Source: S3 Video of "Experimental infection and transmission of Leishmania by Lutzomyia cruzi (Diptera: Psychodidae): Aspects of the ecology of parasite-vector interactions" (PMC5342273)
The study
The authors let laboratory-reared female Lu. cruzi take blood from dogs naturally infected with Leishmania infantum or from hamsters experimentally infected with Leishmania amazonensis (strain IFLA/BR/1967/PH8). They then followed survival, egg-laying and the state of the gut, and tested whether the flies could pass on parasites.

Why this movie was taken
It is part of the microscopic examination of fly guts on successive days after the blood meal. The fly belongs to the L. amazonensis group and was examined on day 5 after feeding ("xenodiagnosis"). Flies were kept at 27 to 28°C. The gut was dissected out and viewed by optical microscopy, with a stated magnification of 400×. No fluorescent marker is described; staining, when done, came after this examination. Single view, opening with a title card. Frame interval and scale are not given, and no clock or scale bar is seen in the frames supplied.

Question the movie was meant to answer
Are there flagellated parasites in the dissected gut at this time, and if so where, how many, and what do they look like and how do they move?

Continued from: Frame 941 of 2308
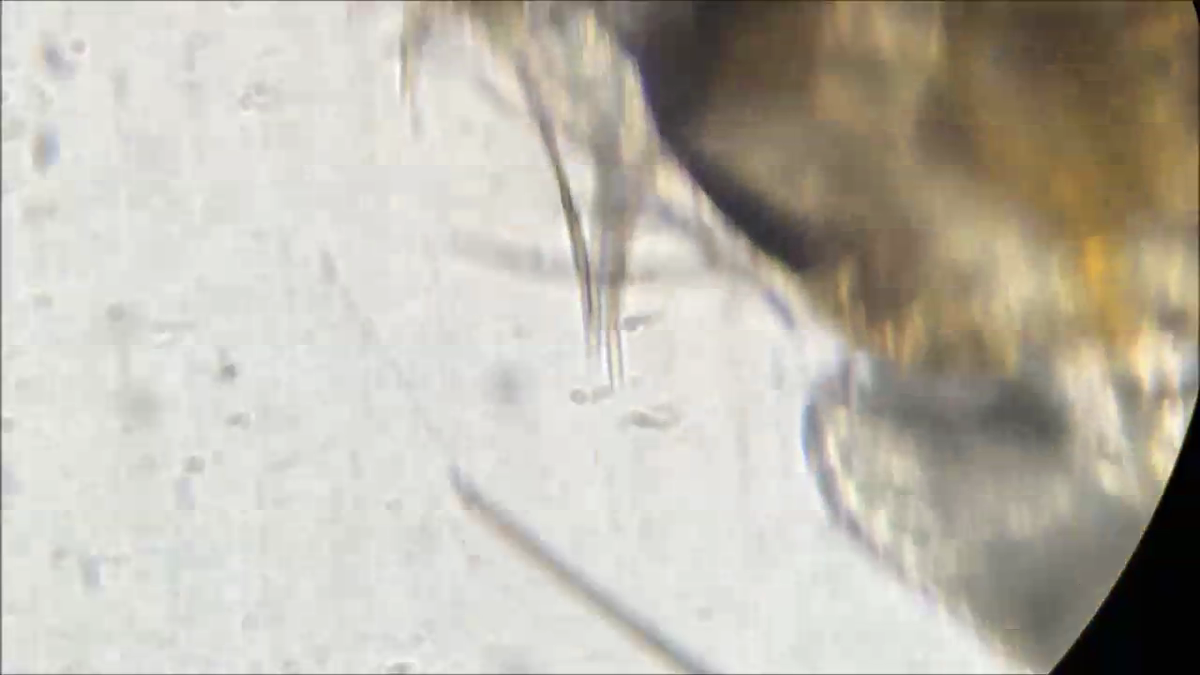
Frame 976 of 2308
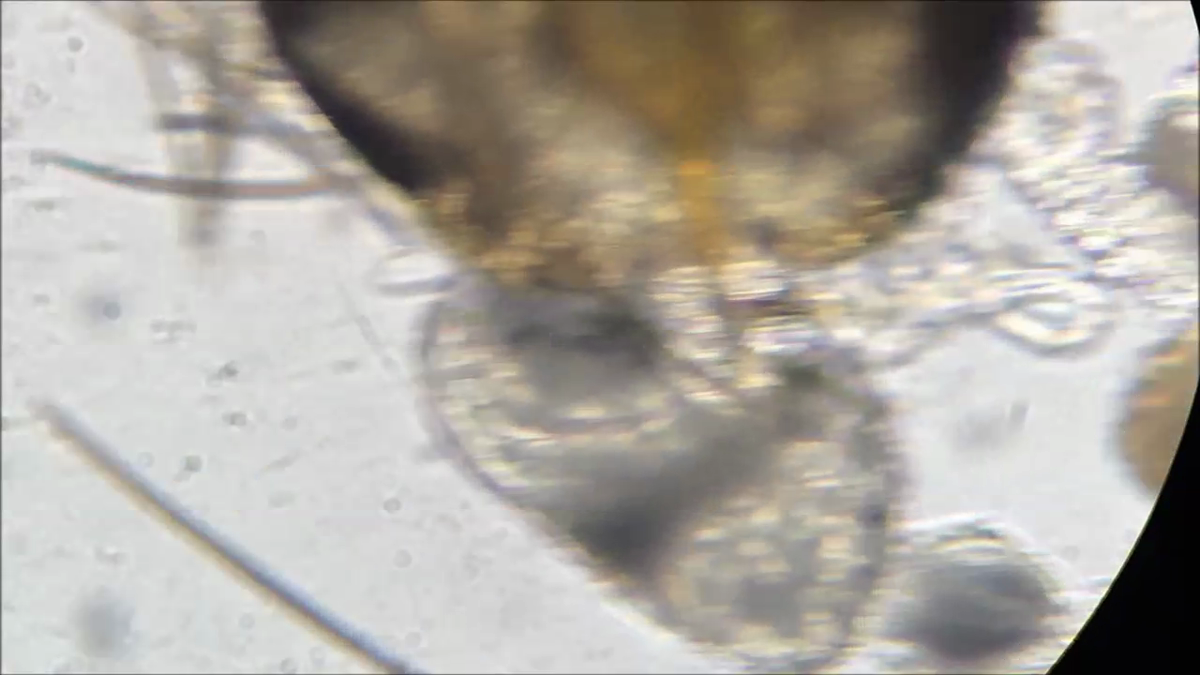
The fly tissue is passive again: the sac-like lobe beneath the opaque mass keeps its outline and internal folds with no sign of contraction, and only focus and then slide movement alter the view. Sharper focus shows a clear outer layer over granular tissue, with a curved band inside like a fold. The lobe now appears as a soft, rounded sac joined to the pigmented body, so my earlier reading of body wall or an appendage base looks less likely. It may be gut or other viscera protruding from the cuticle, though its identity is unproven.

The small bodies near the setae largely hold their places while the slide is still, which weakens the idea that they are swimming promastigotes; debris or immobile cells fit better.

The shift reveals pale, granular clumps, possibly fat body, and large rounded bodies that could be tissue, eggs or bubbles. No packed, writhing parasite population is discernible in the sac, but its thickness could hide one.

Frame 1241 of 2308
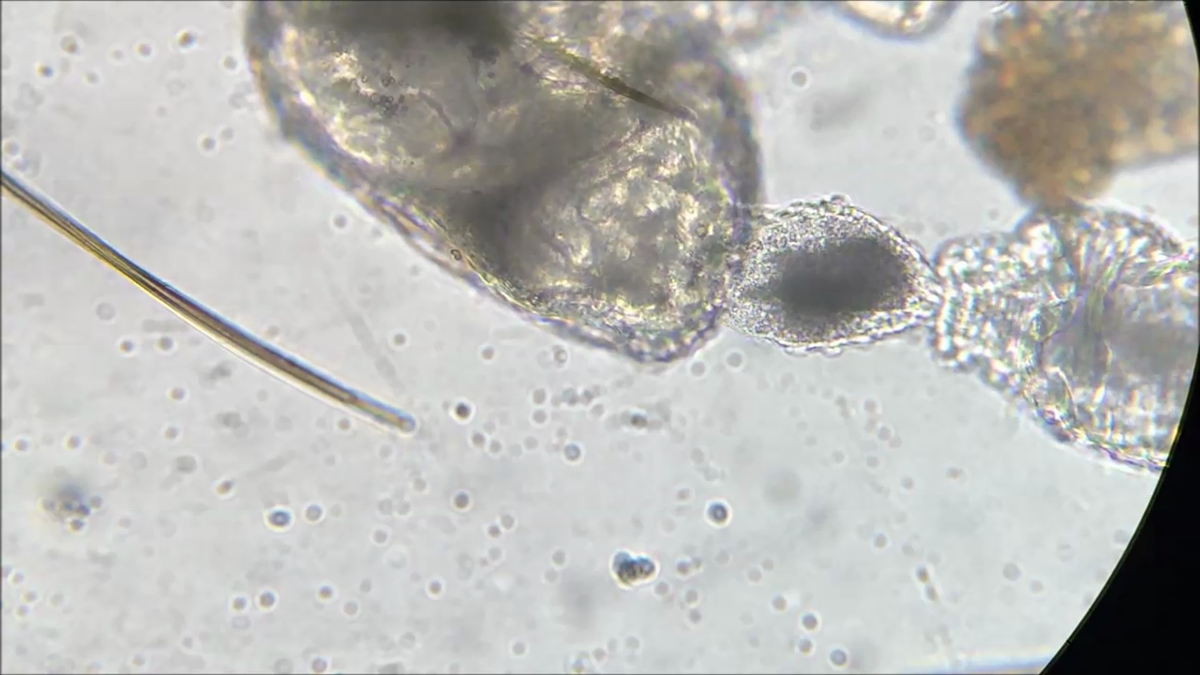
The fly tissue holds its place after the slide stops, and sharper focus resolves the rounded bodies beside the sac as tissue rather than bubbles. One is an oval with a beaded, cell-like rim around a dense core. It lies in line between the sac and a pleated, ribbed neck that widens into folded tissue. That arrangement fits one continuous gut tube, probably hindgut, with residue as the dense core and muscle pleating the neck; an ovarian follicle would not be expected to run into a duct this way at both ends. The sac, joined to the pigmented body on one side and the oval on the other, could then be a rectal chamber, though its identity is unproven.

The neck looks narrower or broader and the sac's fan-like folds give way to granules as the focus moves. The narrow waist returns when the earlier focus returns, so the hindgut is not contracting.

Round particles in the fluid alternate between dark dots and rings with focus while keeping their places, so they are probably passive droplets. No swimming promastigotes or shimmering crowd can be made out, unlike in the earlier lumen.

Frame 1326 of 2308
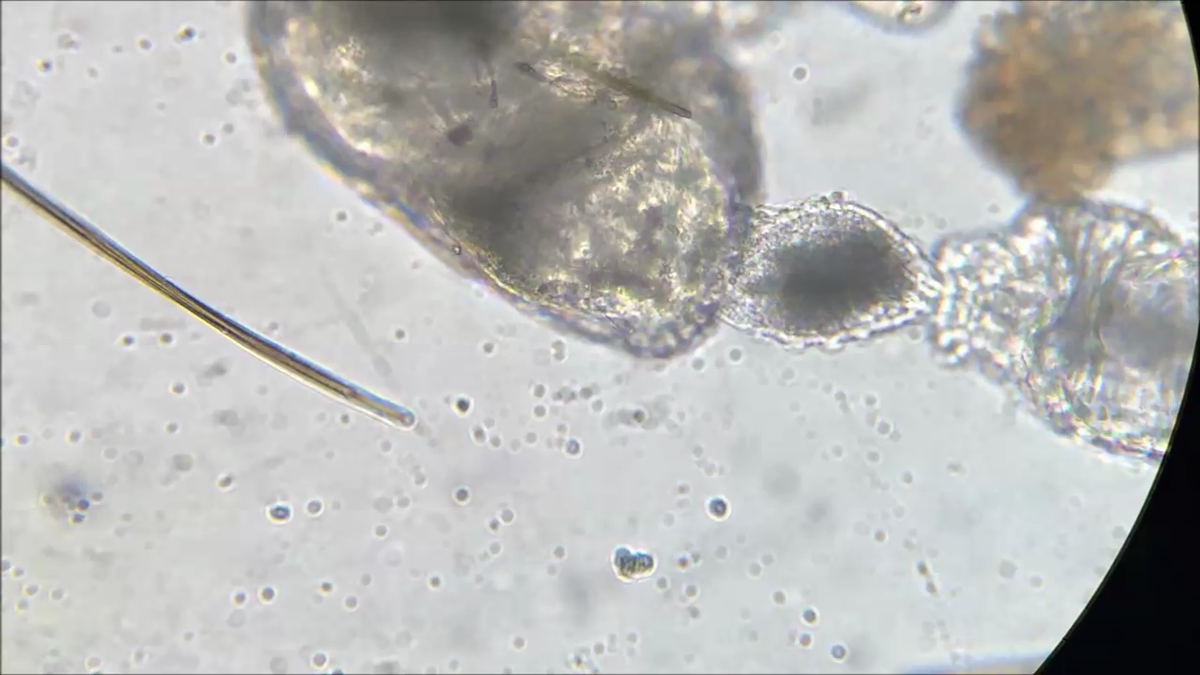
The fly tissue shows no activity of its own over this interval. The ribbed neck keeps its width and its narrow junction with the oval, and the folded tissue beyond it only loses and regains sharpness, so this stretch of probable hindgut is at rest.

The oval keeps its beaded rim and dense core, and its rim tapers directly into the neck, as expected of a tubular segment holding residue. The core neither shifts nor changes shape, so nothing is being moved toward the anus. A few short dark marks sharpen on the sac near the bristle lying across it; they may be setae or scale fragments stuck to it, or a sign that cuticle covers the sac.

The round particles shrink to dots and return to rings in the same places, with no visible self-propelled movement. No promastigotes are discernible here, though thick tissue could still conceal them.

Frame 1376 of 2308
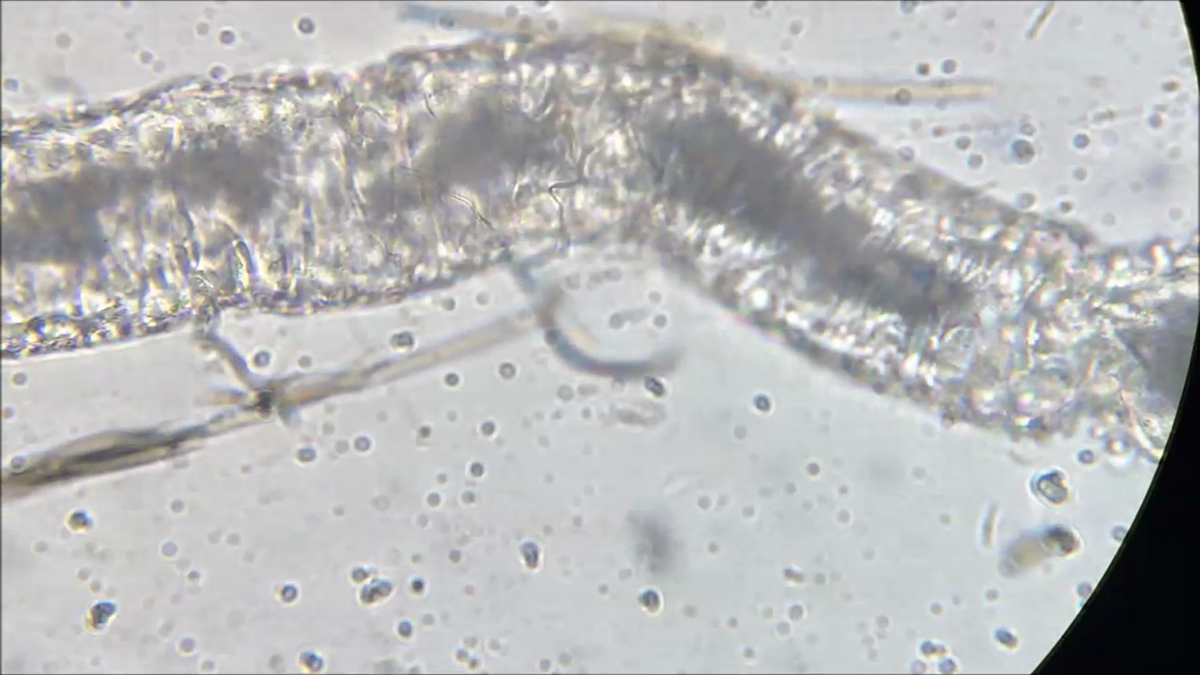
The sand fly's gut does nothing visible here. The slide moves, and the folded tissue beyond the ribbed neck appears to continue into a long tube. This in-line continuity supports reading oval, neck and tube as successive segments of hindgut, drawn out from the abdominal end.

Interrupted dark masses run along the tube's middle, with bright, streaky material between them and the wall. The masses may be residue of the blood meal, in which case digestion or defecation is not complete everywhere, though dense cells or overlapping folds could look similar. The streaks, many lying across the tube, could be crowded promastigotes, perhaps some anchored by their flagella, but epithelial folds and muscle are equally possible. With one sharp view, their movement cannot be judged.

A thin, branching strand reaches the wall and is probably a trachea, which would supply oxygen.

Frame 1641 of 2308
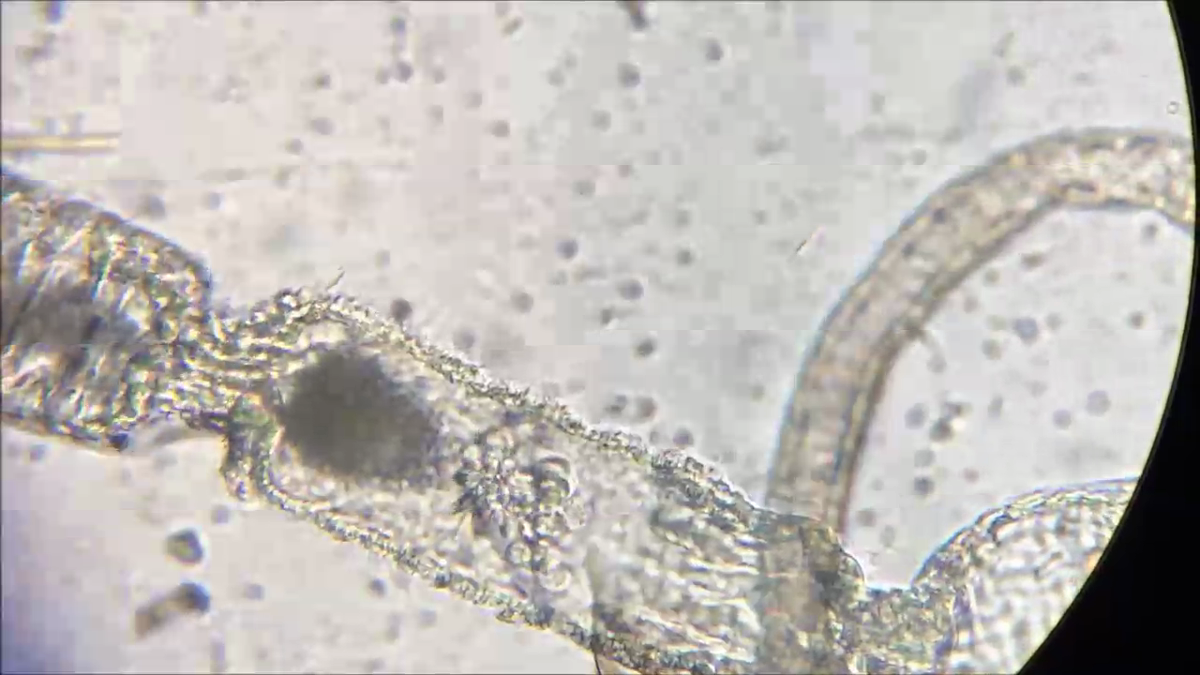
The gut stays still until the slide is moved, with no sign of peristalsis: its width and dark central masses hold while focus passes through its depth. The cross-lying streaks near the wall return in almost the same places when a similar focus is restored. This favours epithelial folds or muscle over the crowded promastigotes I offered earlier, although small movements by cells between them would be missed.

The slide then brings in a sharp waist in the tube, leading to a thinner-walled segment with a compact dark ball. Since the tube runs on from the probable hindgut, the waist is likelier to divide two hindgut segments than to mark the midgut border. A second narrowing under the smooth curved tube, probably a Malpighian tubule, leads toward a pale swelling and is a better candidate for that border. The ball may then be residue awaiting defecation, but dense tissue is possible.

Beyond the ball sits a cluster of rounded, refractile bodies with some projecting ends. A promastigote rosette, shed epithelial cells and excretory concretions all fit, and with one view its movement is unknown. Parasites of the subgenus *Leishmania*, such as *L. amazonensis*, typically develop only in the midgut (PMC9399930), so parasites here should not be assumed established.

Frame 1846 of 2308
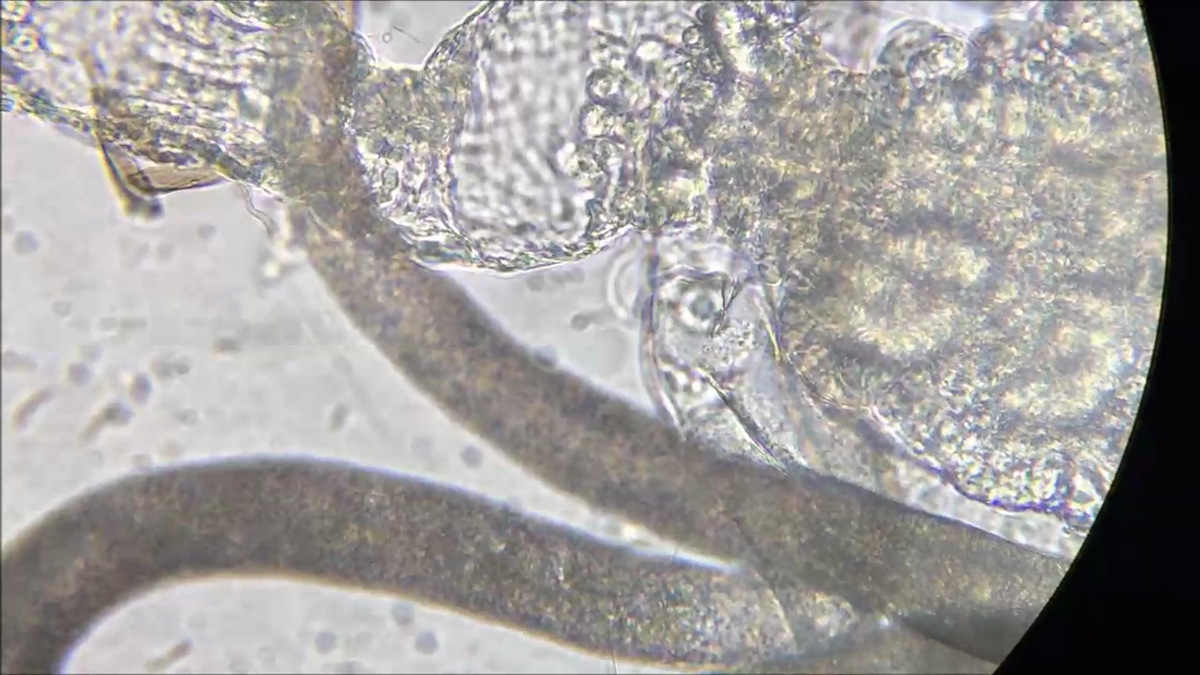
The gut remains passive: its dark ball and constrictions stay put until the slide moves, so nothing is being squeezed along. The cluster beyond the ball changes apparent form as focus shifts, then resolves into large, ring-edged round bodies. Epithelial cells or concretions now seem likelier than a promastigote rosette.

The slide then follows the tube into a rounded bulb that joins a much wider granular mass. Clear, thin-walled ducts leave this join on both sides, one of them forked, and brown granular tubules lie beside them. In sand flies, Malpighian tubules enter through shared ducts at the midgut–hindgut boundary. That boundary is therefore probably here, making the bulb the pylorus, the ball's segment hindgut, and the mass posterior midgut.

The bulb's pale, wavy texture keeps the same ripples whenever it is in view, unlike the lumen crowd filmed earlier, which reshuffled within a few frames. It is therefore probably the folded lining of the pylorus rather than swimming promastigotes, and attached, motionless cells are the remaining alternative. Thick midgut tissue could hide others.

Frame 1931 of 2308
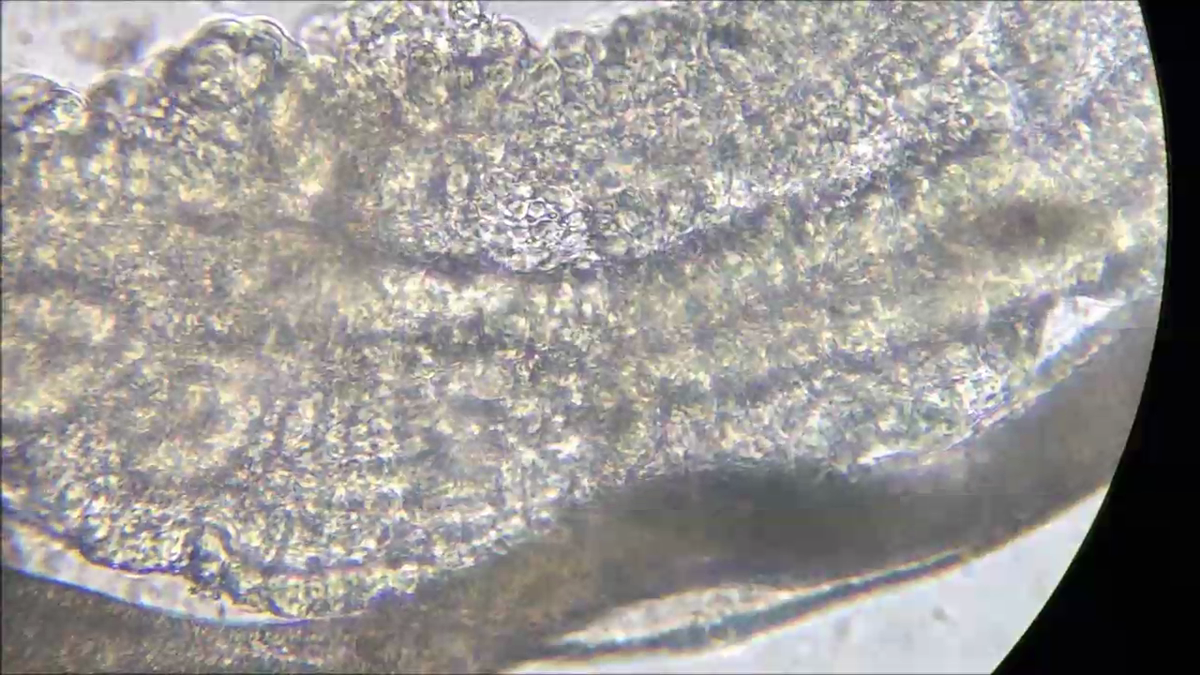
The gut still does no visible work of its own. While the slide rests, the bulb and its ducts hold their shape, and after the slide moves along the wide granular mass, the folds there keep their spacing, so no contraction is passing along it.

The mass extends into a long, broad tube, which supports reading it as posterior midgut. Rounded cells bulge along one edge, probably epithelium, and fine, regular rows near the other fit a lattice of visceral muscle. Lengthwise dark lines suggest a wall folded as the midgut collapsed after emptying. No compact blood mass is evident, although one blurred dark patch could be residue or overlapping tissue.

The short bodies beside the tubules hold both place and angle during the pause, so they are probably debris or immobile cells, not swimming promastigotes. The midgut's glinting texture shows no distinct writhing population, and sharper cell-like outlines in one patch follow a focus change. Parasites deeper in the lumen could remain hidden.

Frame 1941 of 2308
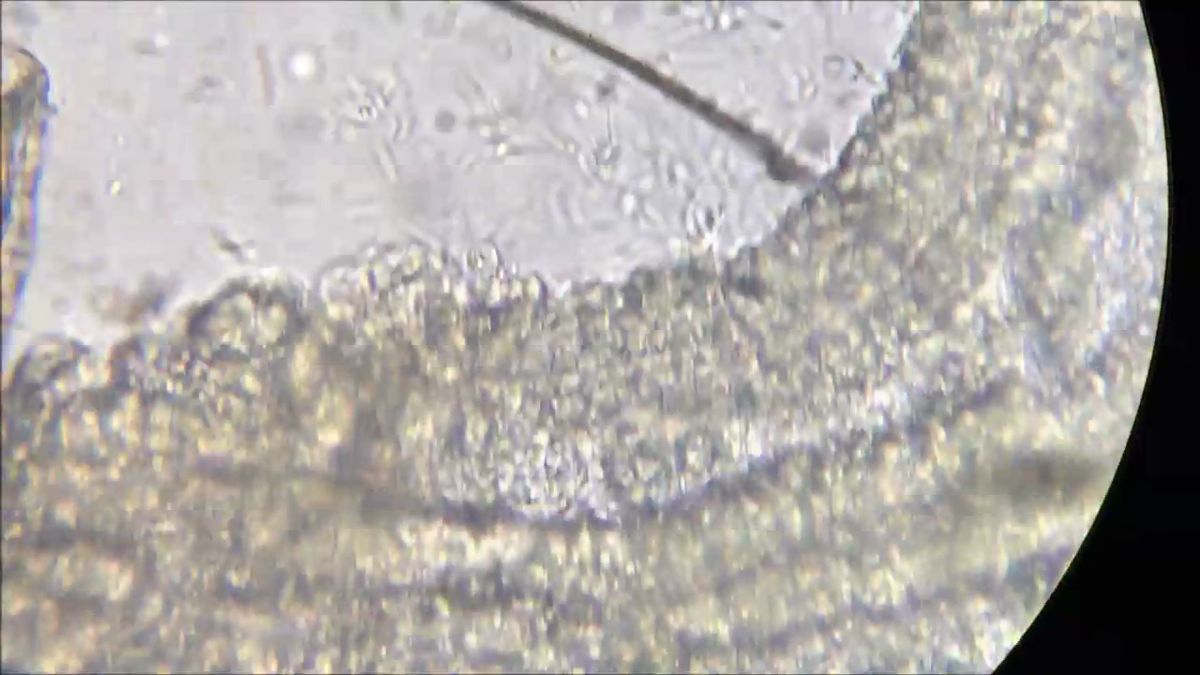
The fluid next to the posterior midgut holds many slender cells, most likely promastigotes, the first convincing group since the recording left the packed lumen. They come into view as the slide moves, so they were already there rather than newly emerging. They are narrow, variously angled and sometimes bent, and they are denser in the hollow beside the gut wall than farther out. That gradient suggests leakage from a nearby tear, although none is visible, and migration through the intact wall should not be inferred.

Some bodies fan out from small clumps. *Leishmania* promastigotes are known to form rosettes with their flagella toward the centre, so these could be rosettes, but overlapping cells or parasites caught on debris would look similar. With one sharp view, swimming cannot be judged and flagella are unresolved.

The midgut itself shows no contraction: its folds and bulging edge cells move together. The dark rod touching it is probably a detached seta.

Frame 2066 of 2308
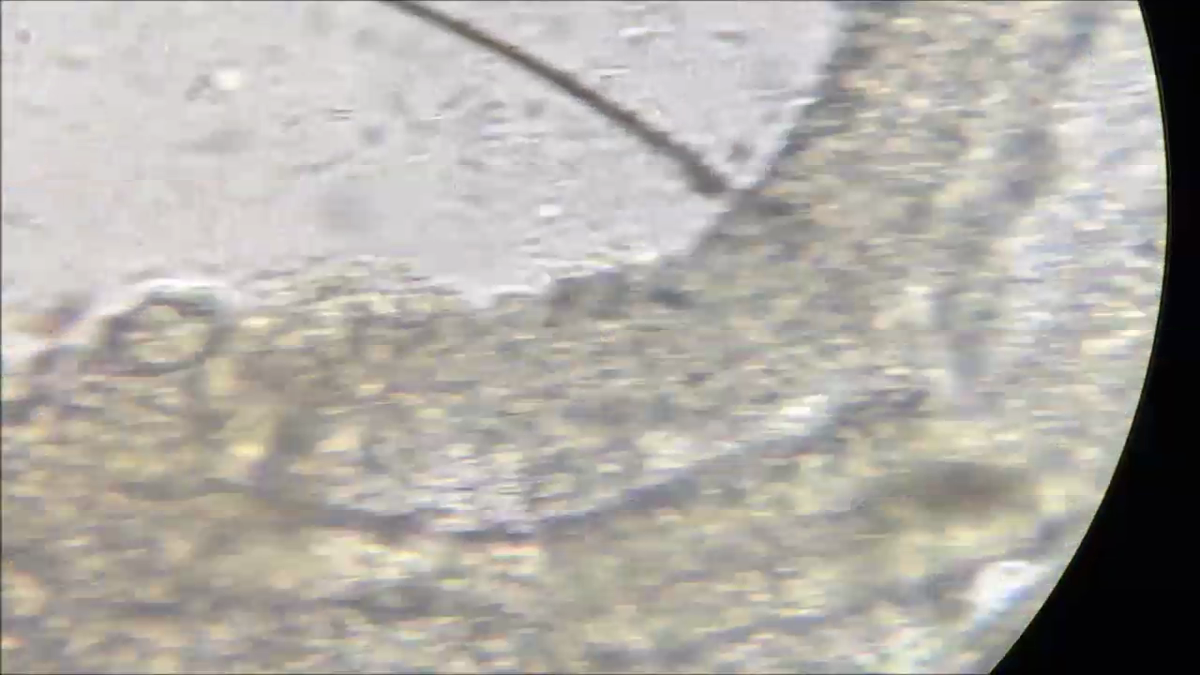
The free slender cells are moving on their own, which strengthens their reading as living promastigotes. While the gut wall, the seta and a round particle among them hold their places, the cells change angle, bend and cross in new combinations, so a current cannot easily explain it. Most stay in the same neighbourhood, suggesting wriggling or turning more than long-distance swimming.

One tuft fans out from a fixed spot on the midgut's outer edge. Its bodies change spread while their bases stay together, as expected of cells held at one end, and another radiating cluster persists in the fluid. These movements favour rosettes over immobile debris, though flagella remain unresolved. A fine line runs inward beneath the tuft; it could mark a small tear through which parasites are escaping, or just a tracheole.

The beaded row of epithelial cells shows no contraction. The final loss of visible parasites comes from slide motion blur, not departure.

